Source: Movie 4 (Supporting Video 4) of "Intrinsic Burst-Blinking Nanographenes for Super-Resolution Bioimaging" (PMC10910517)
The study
The authors synthesise nanographene dyes (large polycyclic aromatic hydrocarbons) carrying hydrophilic side chains and test them as labels for single-molecule localization microscopy (SMLM). This method locates individual dye molecules over many camera frames, and needs neighbouring molecules to emit at different times.

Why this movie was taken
It is one of a series in which labelled fibrils are imaged in solutions of different pH, from 1 to 13; this one is labelled pH 5. The sample is amyloid fibrils of the peptide Aβ1–42, not cells. The dye, DBOV-OTEG, is attached to the fibrils by physisorption, and no additive is used in the solution. Single greyscale panel: bright signal is dye fluorescence. It appears to be camera frames rather than a reconstructed image, though the paper does not say so explicitly. The printed clock runs from 0.00 to 5.00 s over 101 frames, about 50 ms per frame. Scale bar 2 µm.

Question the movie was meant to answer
How does the fluorescence of the dye on the fibrils behave from frame to frame at this pH, and where is the signal located?

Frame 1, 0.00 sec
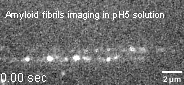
Aβ1–42 peptides stack into β-sheets that run the length of a fibril. In other work such fibrils are around 10 nm wide and micrometres long, so this microscope can resolve their length but not their width. DBOV-OTEG has a flat aromatic core that emits light and hydrophilic side chains that keep it soluble. It sits on the fibril without a covalent bond, probably held by hydrophobic contacts between the core and the peptide surface. For localization microscopy, each dye must spend most of its time dark and emit in brief bursts. Many dyes need thiols or oxygen scavengers to do this, but none are added here, so the movie tests whether DBOV-OTEG switches unaided at pH 5. That is close to the reported isoelectric point of Aβ, where the fibrils should carry little net charge.

At the start, emitting dye marks two roughly parallel tracks about 1 µm apart, probably two fibrils or thin bundles. The lower track carries the brightest spots, and the upper one is dimmer and patchier. Only one faint spot lies clearly off them, so detectable dye is mostly fibril-bound. The brightest spots may each contain several dyes emitting together. The gaps could hold dark dyes or none, which a single frame cannot distinguish.

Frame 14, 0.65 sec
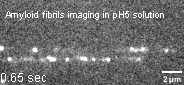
DBOV-OTEG is switching between bright and dark within tenths of a second, without any additive, while the fibrils hold their position. On the upper fibril, a site that was dark at the start brightens from about 0.30 s and is still emitting at 0.65 s, and another lights up by 0.55 s. On the lower fibril, one bright site fades within about 0.3 s. Another fades, stays weak until at least 0.45 s, then emits strongly again from 0.55 s, so bleaching alone cannot explain its fading.

Bound dyes probably enter a long-lived dark state and recover, but dye leaving and fresh dye binding from solution would look similar. Some sites, including one on the lower fibril, emit in every frame sampled and probably hold several dyes whose bursts overlap. New bursts fall on the two tracks, so the signal remains fibril-bound. The isolated spot off the fibrils has faded, with a faint flicker at 0.55 s. Overall emission has not visibly declined.

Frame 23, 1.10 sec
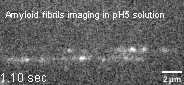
More DBOV-OTEG dyes have switched off than on, so both fibrils now show fewer bright bursts. On the upper fibril, one site stays bright to 0.80 s and is undetectable by 0.90 s, an abrupt loss that suggests one or a few molecules. A broad bright patch on the lower fibril instead shrinks after 0.70 s to a small spot at 0.90 s and vanishes by 0.95 s, probably as several neighbouring dyes turn off in succession. One site on each fibril remains bright in every frame sampled, while new, weaker bursts appear on both.

With the brightest bursts gone, faint emission traces much of the lower fibril around 0.95–1.00 s. Some earlier gaps therefore hold dye, perhaps many molecules emitting weakly or in flashes shorter than a frame. The net drop could reflect dyes accumulating in a dark state, bleaching, detachment or chance; later recovery at the silenced sites would argue against bleaching alone.

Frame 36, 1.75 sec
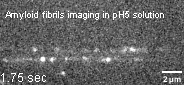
DBOV-OTEG dyes silenced around 0.9–1.0 s now emit again, so dark sites are not simply bleached. Recovery is partial: strong bursts return, but the lower fibril's total light stays about a fifth below that of the first 0.7 s. The upper site lost at 0.90 s is clearly back by 1.25 s, at about half its former brightness and 0.04 µm away, so a different dye there is likelier than the same one.

On the lower fibril, a strong burst lasts only from 1.15 to 1.25 s. A nearby site that went dark at 1.00 s is on from 1.40 to 1.65 s, dark for the single frame at 1.70 s and on again at 1.75 s, each time at the same place within about 0.01 µm, which favours one dye recovering from a dark state. The lasting lower site loses its brighter part at 1.20 s and leaves a steady neighbour about 0.3 µm away, so it holds at least two emitters.

The off-fibril spot from the start of the movie reappears at 1.65 s, at the same position within about 0.03 µm, after roughly 1 s of darkness. It is probably dye adsorbed to the surface, and it blinks without a fibril.

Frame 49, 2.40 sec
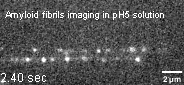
DBOV-OTEG dyes keep switching at scattered sites along both fibrils, and overall emission holds up, so bleaching has not visibly depleted the label halfway through the movie. On the lower fibril, one site bright at 1.75 s fades by 1.85 s, stays dark through 2.20 s and is bright again at 2.40 s. Another is bright at 1.85 s, dark at the intervening time points and bright again at 2.40 s. These repeats fit dark-state recovery, though rebinding or a different dye within the same blurred spot remains possible. A third site emits strongly from 1.95 to 2.20 s, then is dark by 2.30 s.

On the upper fibril, a stretch over 1 µm long glows almost continuously from 1.85 to 2.10 s, then separates into distinct spots by 2.20 s. Several dyes there were probably on together, which would hinder localizing each one until some switched off. The off-fibril spot is gone by 1.95 s; most bursts still follow the fibrils.

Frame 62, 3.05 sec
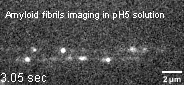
DBOV-OTEG keeps switching on fixed fibrils, and different dyes take turns emitting along the lower one. One burst there, from 2.45 to 2.55 s, is followed at 2.75–2.85 s by another 0.3–0.4 µm away, most simply from a different dye. This turn-taking lets localization microscopy build up a fibril's outline.

Near one end of the lower fibril's emission, a site goes from bright at 2.50 s to dark at 2.60 s, then is bright at 2.85 s, weak at 2.95 s and strong at 3.05 s. Farther along, the repeatedly blinking site is on at 2.55–2.70 s, dark at 2.75–2.85 s and on again from 2.90 s, still at the same place within about 0.02 µm, which favours one recovering dye. The brighter part of the lasting lower site returns at 2.85 s after about 1.6 s off. A strong site lasts from 2.35 to 2.85 s, then is lost, too recently to call it bleached.

On the upper fibril, a previously almost silent site emits weakly from 2.75 s and jumps to full brightness at 3.00 s, so emitters are still being recruited. At 2.90–2.95 s, bursts step obliquely from the lower track to the upper, possibly marking a crossing fibril segment or merely chance alignment.

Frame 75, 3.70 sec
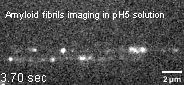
DBOV-OTEG dyes switch independently along the two fibrils. On the lower fibril, a strong site emits from 3.00 to 3.50 s and is off by 3.55 s; a neighbour about 0.6 µm away is on only at 3.25 s. The strong site falls to about half for the single frame at 3.35 s. That could mean that one of several dyes switched off, or that a dye was dark for part of the exposure. The brighter part of the lasting lower site goes off at 3.20 s and returns at 3.40 s, just as the repeatedly blinking site farther along goes dark.

Dwell times still vary widely. Far along the upper fibril, one strong burst at 3.15–3.20 s recurs for a single frame at 3.55 s in the same place. The compact upper site that reached full brightness at 3.00 s stays on except for the frame at 3.10 s, when it is almost completely dark. Several independent dyes would rarely go off together, so one long-emitting dye with brief dark gaps probably supplies most of its light. By 3.70 s, the long-emitting upper patch brightens into two peaks joined by a bridge, so overlapping dyes would hamper localization there.

The lower fibril gives about a quarter less light than at 2.50–3.00 s while the upper gives slightly more, a difference that uniform bleaching would not produce.

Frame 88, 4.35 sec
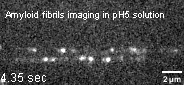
DBOV-OTEG still switches on vigorously late in the movie: emission thins from 3.80 to 4.25 s, then at least four strong bursts appear by 4.35 s, three on the lower fibril and one on the upper. The long-lived sites do not brighten with them, which argues against a change in illumination, so independent dyes probably happened to switch on close together. One of the three is the repeatedly blinking lower site, which returns at its old position after nearly 1 s off, its longest dark period so far. A dark site at this stage is therefore not necessarily bleached.

The upper double-peaked patch loses one peak almost entirely by 3.80 s. Its other part falls by about a third by 3.95 s, only to the level it held for much of the movie, as expected when extra overlapping dyes turn off. Below it, a burst on the lower fibril lasts from 3.95 to 4.15 s. Far along the upper fibril, a compact burst from 3.95 s gives way to two spots about 0.5 µm apart by 4.25 s, probably because a neighbouring dye becomes visible as the first weakens.

Two persistent upper sites each blink for one frame: one is undetectable at 3.85 s, and the compact bright one drops to about a third at 4.05 s. Such gaps are easier to explain with one or two dyes than with a large cluster.

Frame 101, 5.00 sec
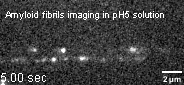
DBOV-OTEG is still switching reversibly on both fibrils as the movie ends. The repeatedly blinking lower site is on at 4.35–4.45 s, dark at 4.50–4.55 s, on again through 4.95 s and lost at 5.00 s, always at the same place within about 0.02 µm. About 1 µm away, an upper site is bright at 4.35 s, undetectable from 4.45 to 4.70 s, bright at 4.80–4.90 s and gone at 5.00 s, also without shifting. Both probably recover from a dark state; rebinding would need to hit nearly the same spot each time. The lower site emits at 4.45 and 4.70 s while the upper is dark, so their shared loss is probably coincidence.

The upper patch regains its second peak at 4.45–4.55 s, then loses it by 4.70 s, so that dimming was not permanent. The compact upper site stays on but falls to about half at 4.50 s, again suggesting that one dye supplies most of its light. The lasting lower site never switches off in this interval.

Over 5 s at pH 5, the dye blinks on fibrils without additives. Detectable fibril light in the last second is within about 6% of the first, the lower fibril having lost about 16% and the upper gained a little, although clipped bright spots make these totals approximate. The darkening of the whole field is an even background drop, not loss of bound dye. Comparing pH values needs the other movies.

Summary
Aβ1–42 fibrils act as a fixed scaffold for DBOV-OTEG, which probably binds through hydrophobic contacts and emits in bursts. Emission marks two tracks about 0.9 µm apart, probably two fibrils or thin bundles, and both hold position from 0.00 to 5.00 s. Burst durations vary from one 50 ms frame to about 2 s or more. The lower fibril's light fell by about a fifth by 1.10 s, stayed low at 1.75 s, was nearly restored at 2.0–3.0 s and then fell again; the upper fibril's did not follow. One lower site switched on at least eight times from 0.50 s, each time at the same place within about 0.02 µm, with dark periods from 0.05 to nearly 1 s. A long-emitting upper patch formed two peaks at 3.70 s, lost one by 3.80 s, regained it at 4.45–4.55 s and lost it again by 4.70 s. Same-place returns favour a reversible dark state, although rebinding at one preferred spot is not excluded. Some returns are different: an upper site lost at 0.90 s came back dimmer and about 0.04 µm away, probably as another dye.

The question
The movie clearly shows that, at pH 5 without additives, dye on the fibrils blinks within tenths of a second or faster. Detectable fibril light in the last second is within about 6% of the first, although clipped bright spots make this approximate; the field darkens because an even background falls by almost half. Signal is overwhelmingly fibril-bound. The main exception, a spot below the tracks at 0.00–0.30, 0.50–0.55 and 1.65–1.85 s, is one stationary, blinking site. The answer is partial on mechanism. In the companion movie in air, where no solution can supply fresh dye, a site also blinks repeatedly, so rebinding is not required there. Intrinsic blinking is reported for parent DBOV in very different environments (PMC8283754), and a non-emitting radical cation has been proposed as the off state of DBOV-Mes (PMC11794581); neither was tested here. Photon counts cannot be recovered because the brightest spots are clipped. One movie cannot show pH dependence.

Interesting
First, persistence has more than one form. The broad upper patch emits in every frame with changing shape, so it probably holds several dyes. The lasting lower site combines a steady emitter with a switching one about 0.3 µm away. A compact upper site, almost silent before 2.75 s, reaches full brightness at 3.00 s and stays on to the end, apart from a nearly dark frame at 3.10 s and partial drops at 4.05 and 4.50 s, which suggests one dominant dye. Confidence is moderate; photon-count steps in unclipped data could test this.

Second, faint emission fills gaps along the lower fibril throughout the movie and is easiest to see at 0.95–1.00 s, when few bursts compete. It could come from densely bound, weakly emitting dyes, very short bursts or the fibril itself. Confidence is moderate that it is real and low on its cause; an unlabelled fibril and faster imaging would separate these.

Third, the tracks stay parallel for many micrometres, and an oblique line of bursts joins them at 2.90–2.95 s. The lower track ends beside a gap of about 1 µm in the upper one. They could be linked fibrils, one looped fibril or fibrils aligned by flow during deposition; averaging all frames shows no resolved bridge at that end. Confidence is low; a reconstruction from many frames or atomic force microscopy of the same area could decide.

